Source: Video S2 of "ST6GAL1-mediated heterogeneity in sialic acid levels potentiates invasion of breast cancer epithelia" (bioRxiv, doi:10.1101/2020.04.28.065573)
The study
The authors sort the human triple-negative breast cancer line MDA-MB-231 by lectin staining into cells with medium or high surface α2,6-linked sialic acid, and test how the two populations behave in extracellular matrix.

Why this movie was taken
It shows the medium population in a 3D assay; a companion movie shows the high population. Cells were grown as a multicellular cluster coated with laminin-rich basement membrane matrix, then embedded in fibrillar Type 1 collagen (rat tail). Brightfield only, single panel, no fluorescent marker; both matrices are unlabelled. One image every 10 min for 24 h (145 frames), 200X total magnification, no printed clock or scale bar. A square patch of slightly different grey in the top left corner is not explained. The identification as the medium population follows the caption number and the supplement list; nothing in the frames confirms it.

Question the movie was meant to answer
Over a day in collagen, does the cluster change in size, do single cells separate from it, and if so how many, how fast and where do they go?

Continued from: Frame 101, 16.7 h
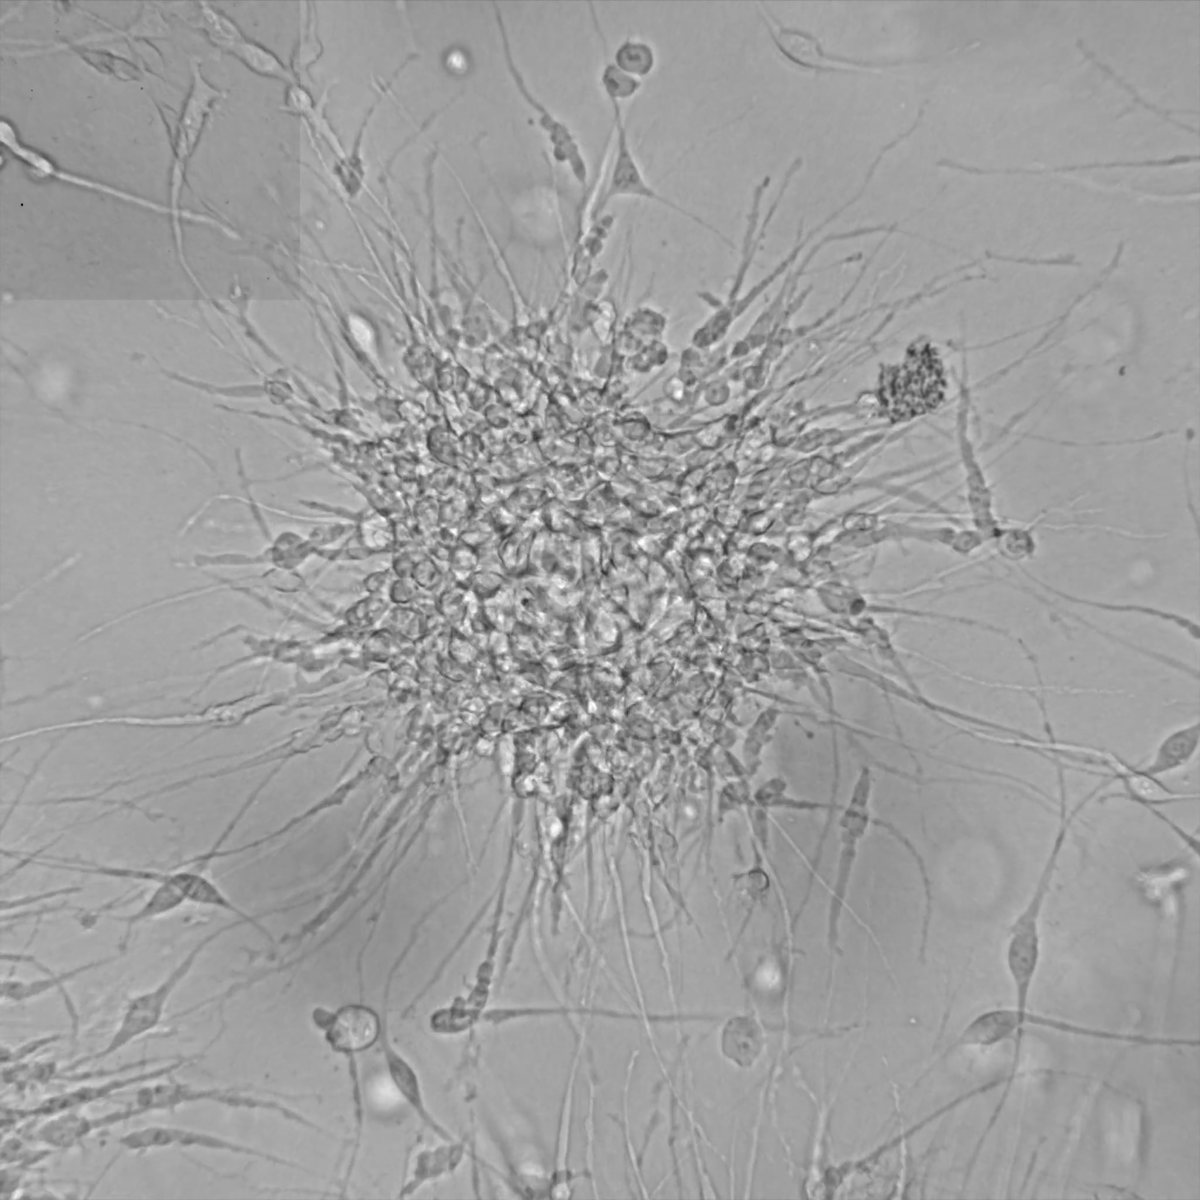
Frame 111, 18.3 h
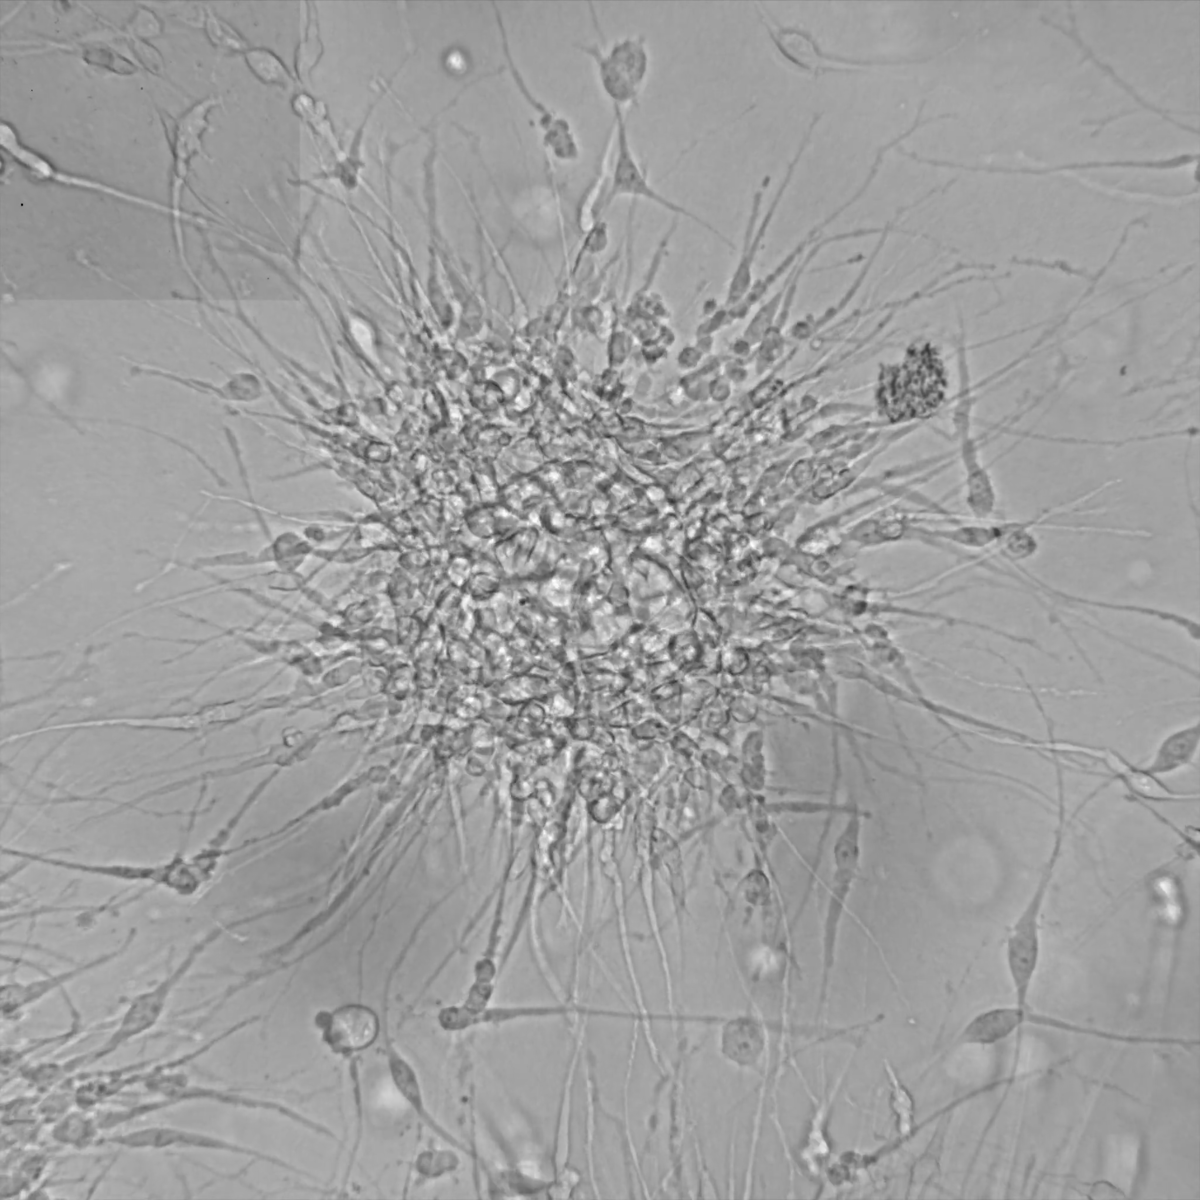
Cells are leaving in turn: some bodies advance as earlier leavers wait. The second body on the upper left moves out by about one more body width and becomes smooth and pear-shaped behind its leading process. A gap now shows behind it, making it a more convincing third leaver. The first upper left leaver stays in place and puts out short new spikes, probably probing for another grip. The lower left body creeps about another body width along its process. On the upper right, a body slides about two body widths between roughly 17.0 and 17.7 h along a process that was already in place at 15.0 h, so reaching can precede movement by hours. It comes from a clump just outside the margin; the long-stalled round body nearby has still not moved.

At the lower right, several bodies shift outward in file, consistent with followers using a shared path. The right-margin leaver holds its place while its follower advances and a neighbouring lone cell draws away, so that contact was temporary.

The daughters above the cluster put out spikes and overlap, so they briefly look like one broad body; the clean separation seen at 16.7 h makes failed cytokinesis unlikely. The lobed top-margin cell fragments further, favouring blebbing or death over division.

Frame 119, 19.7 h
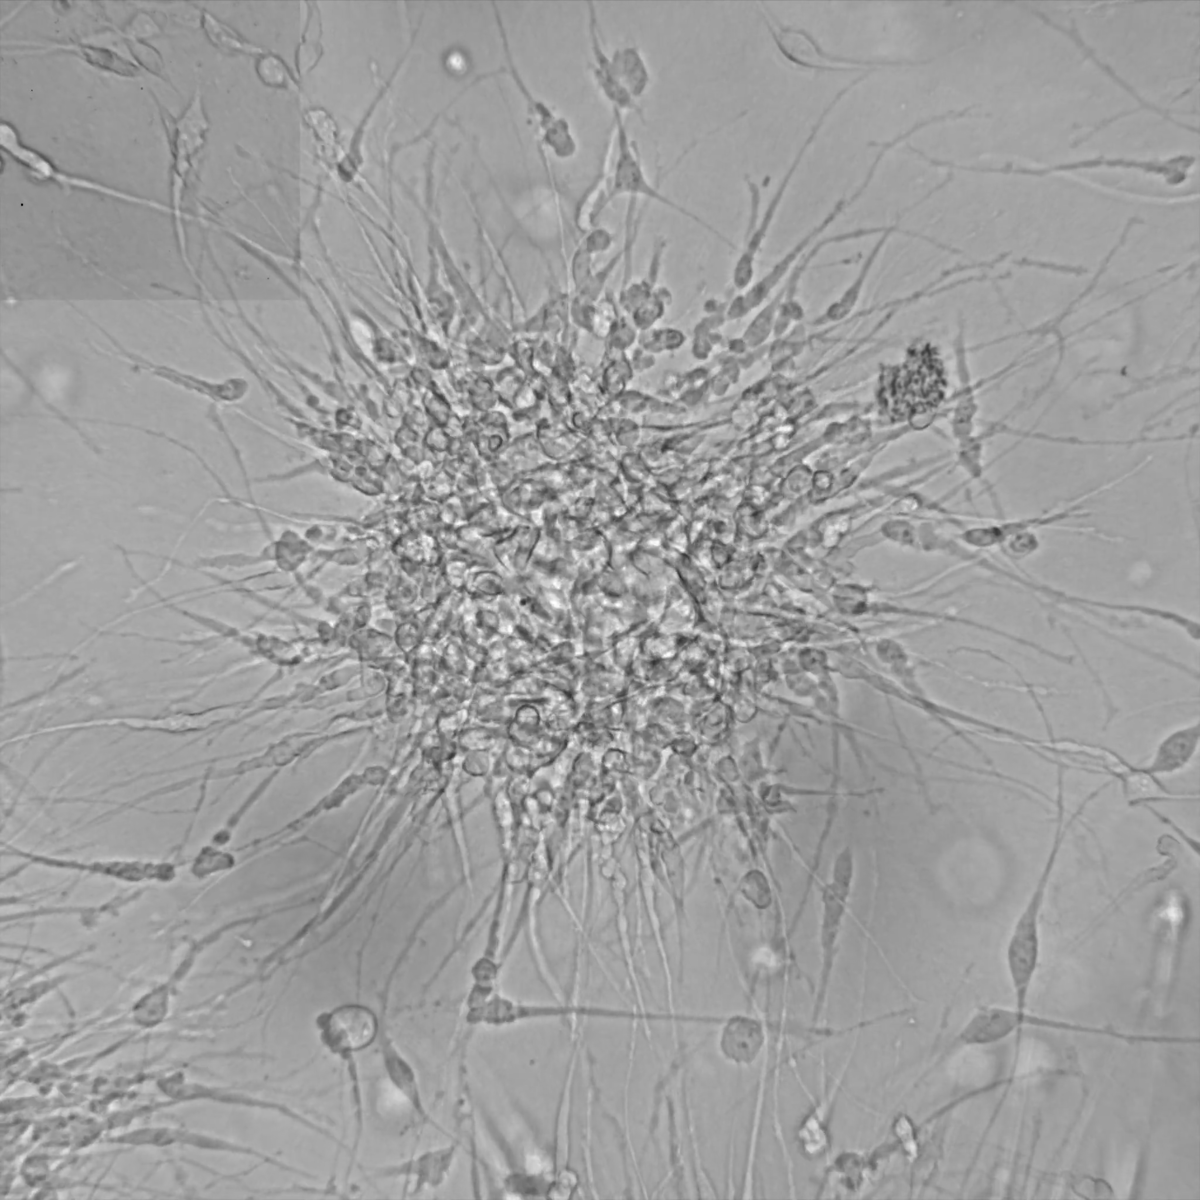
Cells continue to leave by repeated extension and pulling, but followers now separate from one another as well. On the right margin, the thick tail resolves into a second compact body just behind the leader and a third further back, with a gap between them, so this looks like cells in file with only weak contacts. A fifth candidate appears on the upper right, where a body moves out nearly two body widths and takes a spindle shape behind its leading process. On the lower left, the fourth candidate creeps another body width, and two more bodies, one smooth and one beaded, now sit on their own processes beyond the margin, still joined to it by strands.

The first upper left leaver still waits, but a long process now runs away from the cluster, probably a new grip that could precede another step. A daughter of the lone cell that divided at 14.5 h has crept the other way along the same track and now presses against it. The second advances about half a body width.

Below the cluster, a lone cell that had crept toward it stays beaded, while the lone cell touching it slides more than a body width sideways along its own long process; neither came from the cluster.

The pair at lower left splits, one cell moving about a body width toward the cluster and the other away. The lobed top-margin cell regathers into a clump, making death less certain. The cluster's core hardly widens.

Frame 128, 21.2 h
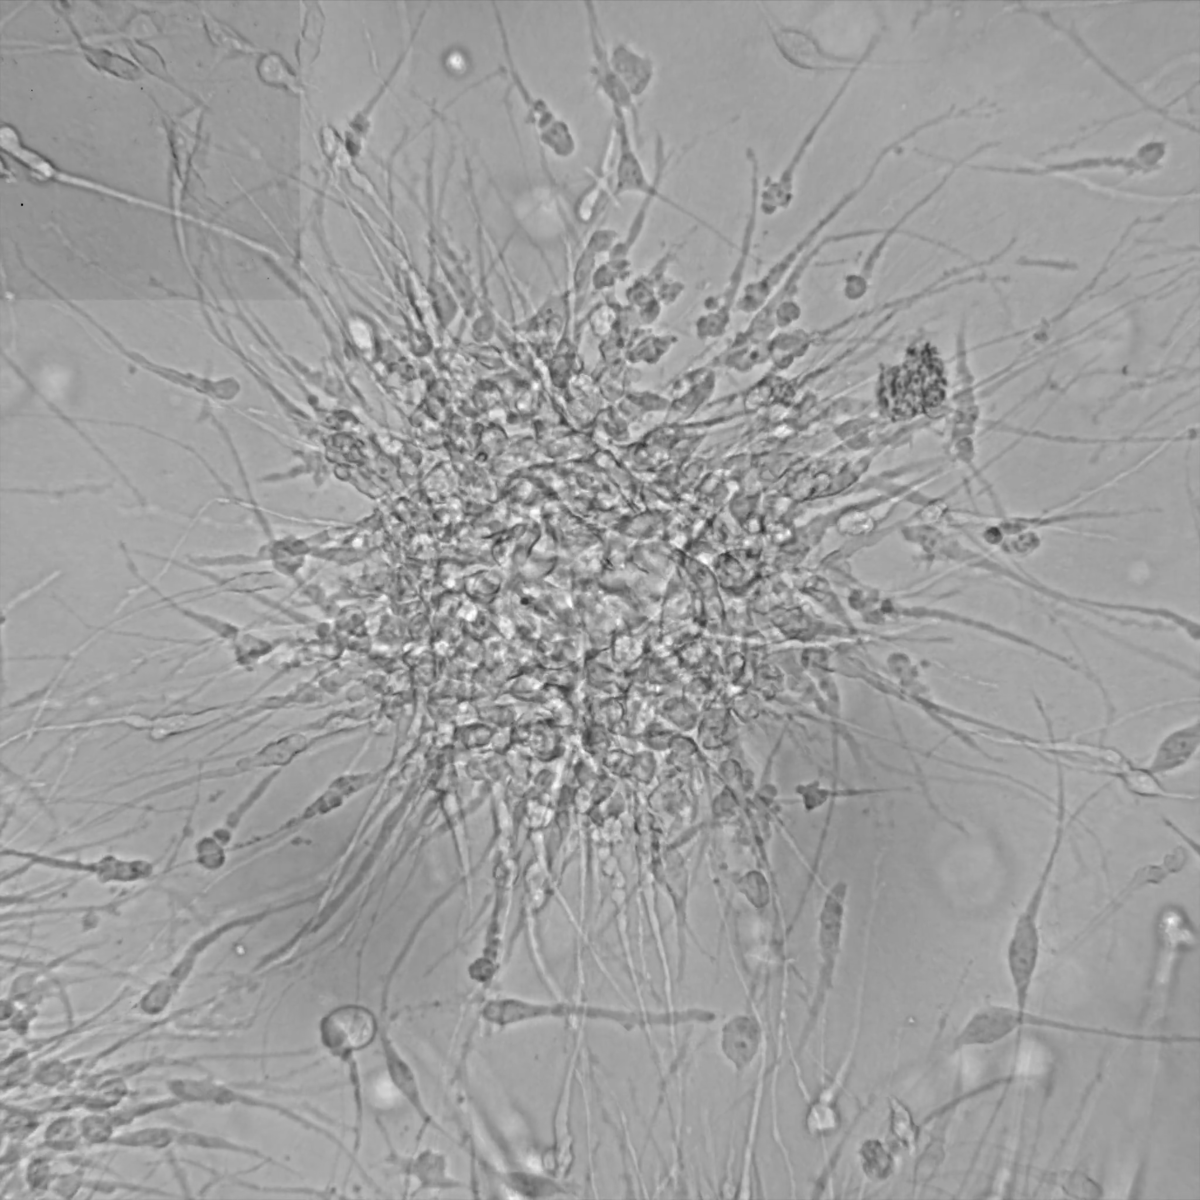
Departures are speeding up locally, with more cells crossing from attached to free. On the upper right, the body that slid earlier moves out about two to three body widths, mostly by 20.7 h. It ends lobed and clear of the margin behind a long straight process, a strong sixth candidate; a nucleus released from a tight spot under actomyosin pull could explain the fast phase. The fifth candidate shortens into a round body with little net advance, so it is probably pausing.

The first upper left leaver advances about one body length along the process that formed earlier, supporting my reading of it as a new grip. The inward-moving daughter slips past it along the same track, so this path carries cells both ways and seems to be a shared guide rather than a one-way route out. The second hardly moves. At the lower right, a spiky body creeps out by over one body width and stands clear, making a seventh candidate. The lower left fourth candidate gains about another body width.

Below, the two lone cells that touched move apart as one slides on sideways. In the right-margin file, the leader holds while the third cell spreads and closes up; a further body, at another depth, moves about a body width outward beside them. The core barely widens; thin links could still join some leavers.

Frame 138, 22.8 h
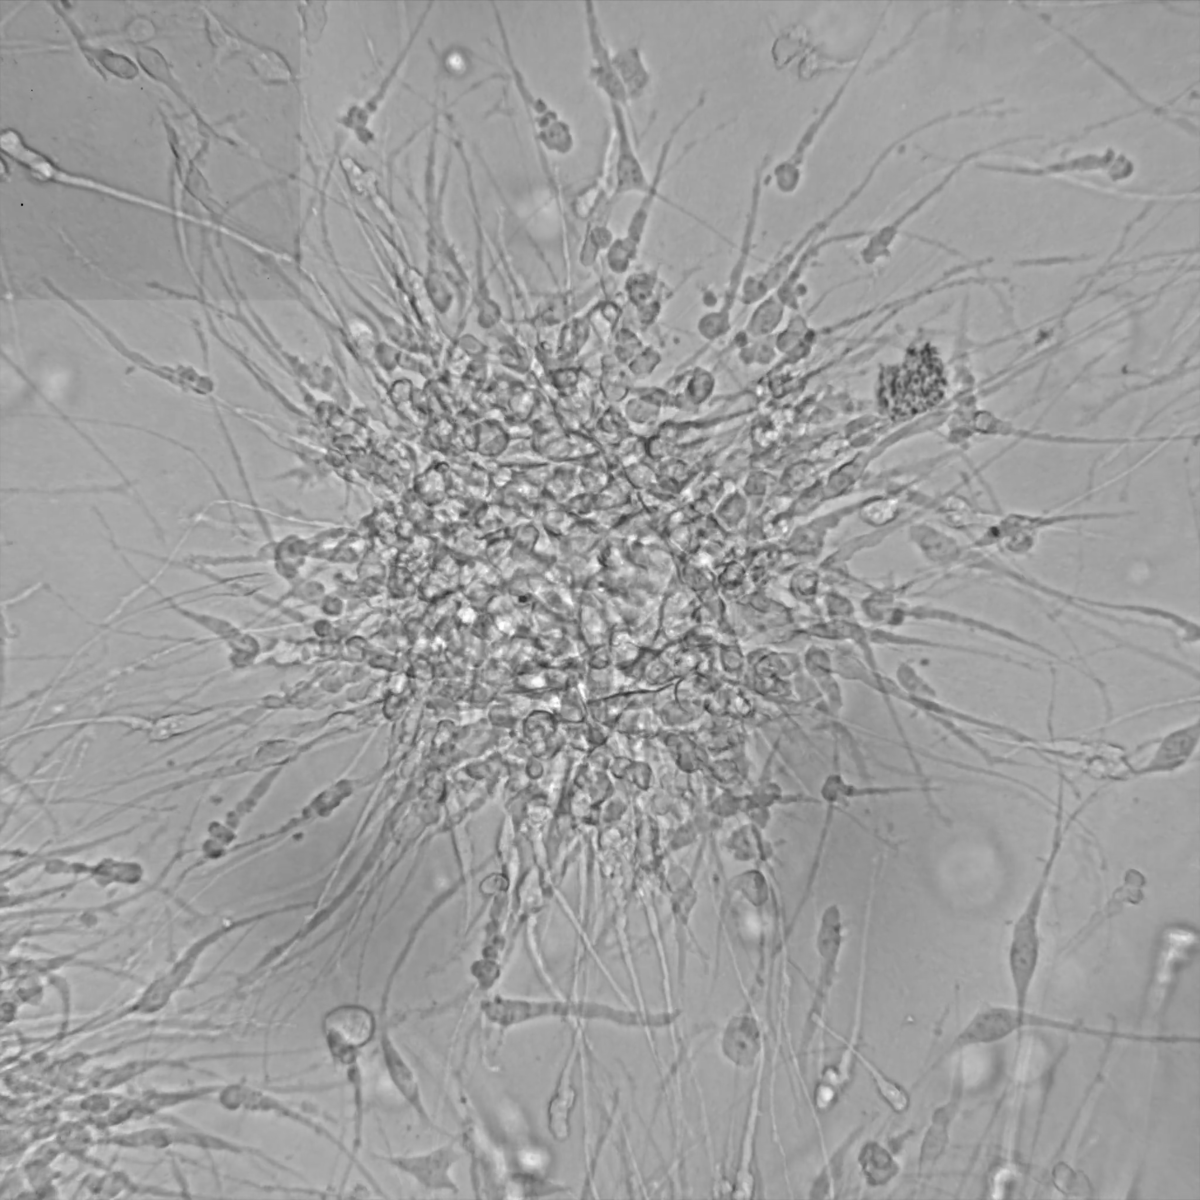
The cells out in the collagen keep alternating between fast steps and pauses, with the roles swapped. The fifth candidate, round and paused at 21.2 h, moves about two body widths along its long process and becomes elongated and lobed. The sixth, so fast earlier, rounds up and gains only about one body width. That fits repeated squeezing through tight pores. The first upper left leaver gains about half a body width, the second elongates and gains more than one, and the lower right candidate gains about one.

At the top margin, a body draws into a spindle behind a lengthening process, a tentative eighth candidate. On the right, a body that had been partly hidden under a dark clump of debris comes out past a lone cell and moves about two body widths along a long outward process; it probably came from the cluster, but its track is broken. The core barely widens, and focus sharpens some margin cells.

A lone cell above and to the right rounds up by 22.3 h and is two cells by 22.5 h, so it divides.

A dense group in the lower left corner also sends cells and processes outward, so some lower left cells I called lone may come from it.

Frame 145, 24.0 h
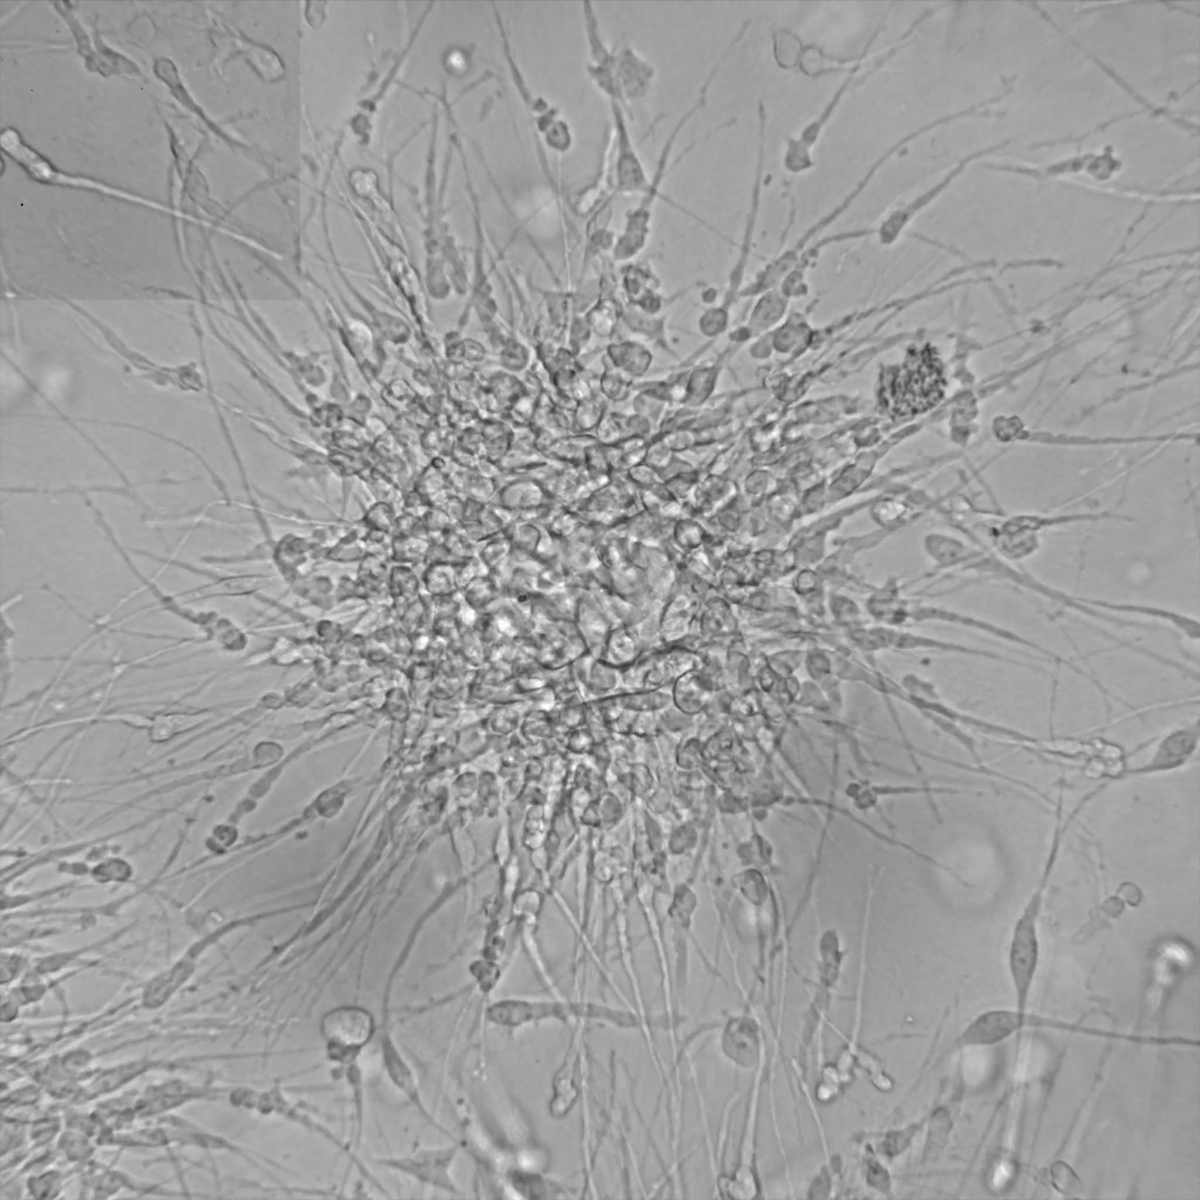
Cells are still leaving in short steps when the movie ends, with no sign of a plateau. The fifth and sixth candidates each gain about a body width, the fifth becoming a compact oval, and the lower right one moves a similar distance outward. The body that emerged from under the debris moves on by about another body width. The first upper left leaver pauses again. On the left margin, a body pulls roughly a body width outward behind a lengthening process, another tentative candidate. The daughters of the dividing lone cell above and to the right stay side by side as two smooth outlines.

Over the day, small gains in each interval add up: the dense core ends roughly one and a half times as wide as at the start, with a loosened edge that makes this approximate. About a dozen or slightly more cells probably move out, mostly after 9 h, on several sides and roughly radially. Hours of reaching before bodies follow suggest that moving the body and nucleus, rather than protrusion, limits escape, though firm adhesion could also hold bodies back. Hidden links, focus and neighbouring cells make that count approximate. This movie alone cannot show what sialic acid contributes; that needs the high population.

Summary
The cluster models a tumour whose cells must get through laminin-rich matrix before pulling on collagen. It starts compact. Protrusions, probably actin-driven, appear by 0.7 h, surround it by 2 h and reach roughly half its width by 4.5 h, with bodies still behind. From about 5.3 h some bodies follow, and the first probable leavers separate by 11.8 h. Departures then accumulate around the margin through short advances, pauses and occasional reversals, including a slow creep on the lower left, cells in file at the right by 19.7 h and a fast step at the upper right by 20.7 h. Integrin grip and actomyosin pull probably drive these steps. Hours of reaching before movement suggest that moving the nucleus and body limits escape, not protrusion; strong adhesion is another possible brake, since it confines these cells in stiff-fibred collagen (PMC6853323).

Small gains add up to a dense region roughly one and a half times wider, or nearly twice if the loosened edge is included. Outward movement probably dominates. Three lone cells are seen to divide into two during the day, so division adds to the single cells in the gel and may contribute to the cluster.

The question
The movie answers partly. The cluster enlarges and loosens: the 0, 4.5, 13.5 and 24 h frames show this, although the final edge is ill-defined. Single cells do separate. About 12 to 14 bodies can be followed from the margin into the gel, some only tentatively, mostly after 9 h; more lie just outside it. Leavers move outward on several sides, some ending about one starting cluster diameter beyond the original margin. Speed is uneven, from two to three body widths in about an hour to hours of pausing; the lower left creeper covers about half a starting cluster diameter in 14 h. Without a scale bar I give no absolute speed. Hidden links, neighbouring cells and lone cells overtaken by the margin limit the count. Sialic acid's role needs counts from both movies: the high population also extends processes and has single bodies outside it by 24 h, so any difference is one of degree.

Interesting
1. Traffic along the tracks runs both ways. A lone cell's daughter creeps about five body widths toward the cluster between 14.5 and 24 h and slips past a leaver at about 21 h, and a lone cell below moves about three widths toward it from about 14 to 16 h, while the lower right pair barely moves from 4.5 h. That argues against simple repulsion from the cluster. Collagen aligned by cluster traction is a good guess, since tumour spheroids orient collagen radially over long distances (PMC4773852) and radial fibres favour invasion (PMC8887745). Test: image collagen by reflection, track labelled cells, and compare gels with aligned and random fibres.

2. Many emerging cells turn beaded or lobed, as at 18.3 and 24 h; some later advance or regather. This could be bleb-based squeezing or injury from tight pores; death remains possible for some. Moderately sure it is often reversible. Test: membrane, nuclear and caspase reporters, with ROCK inhibition and varied pore size.

3. A round cell below the cluster breaks up at 1.3 h and three cells spread from the spot. It was about a fifth wider than the round cell nearby that gave two, so it may have carried extra DNA and divided in three, which could create unequal genomes among cells in the gel. Moderate confidence, since a second cell could lie beneath it. Test: label histones and centrosomes and follow the daughters.

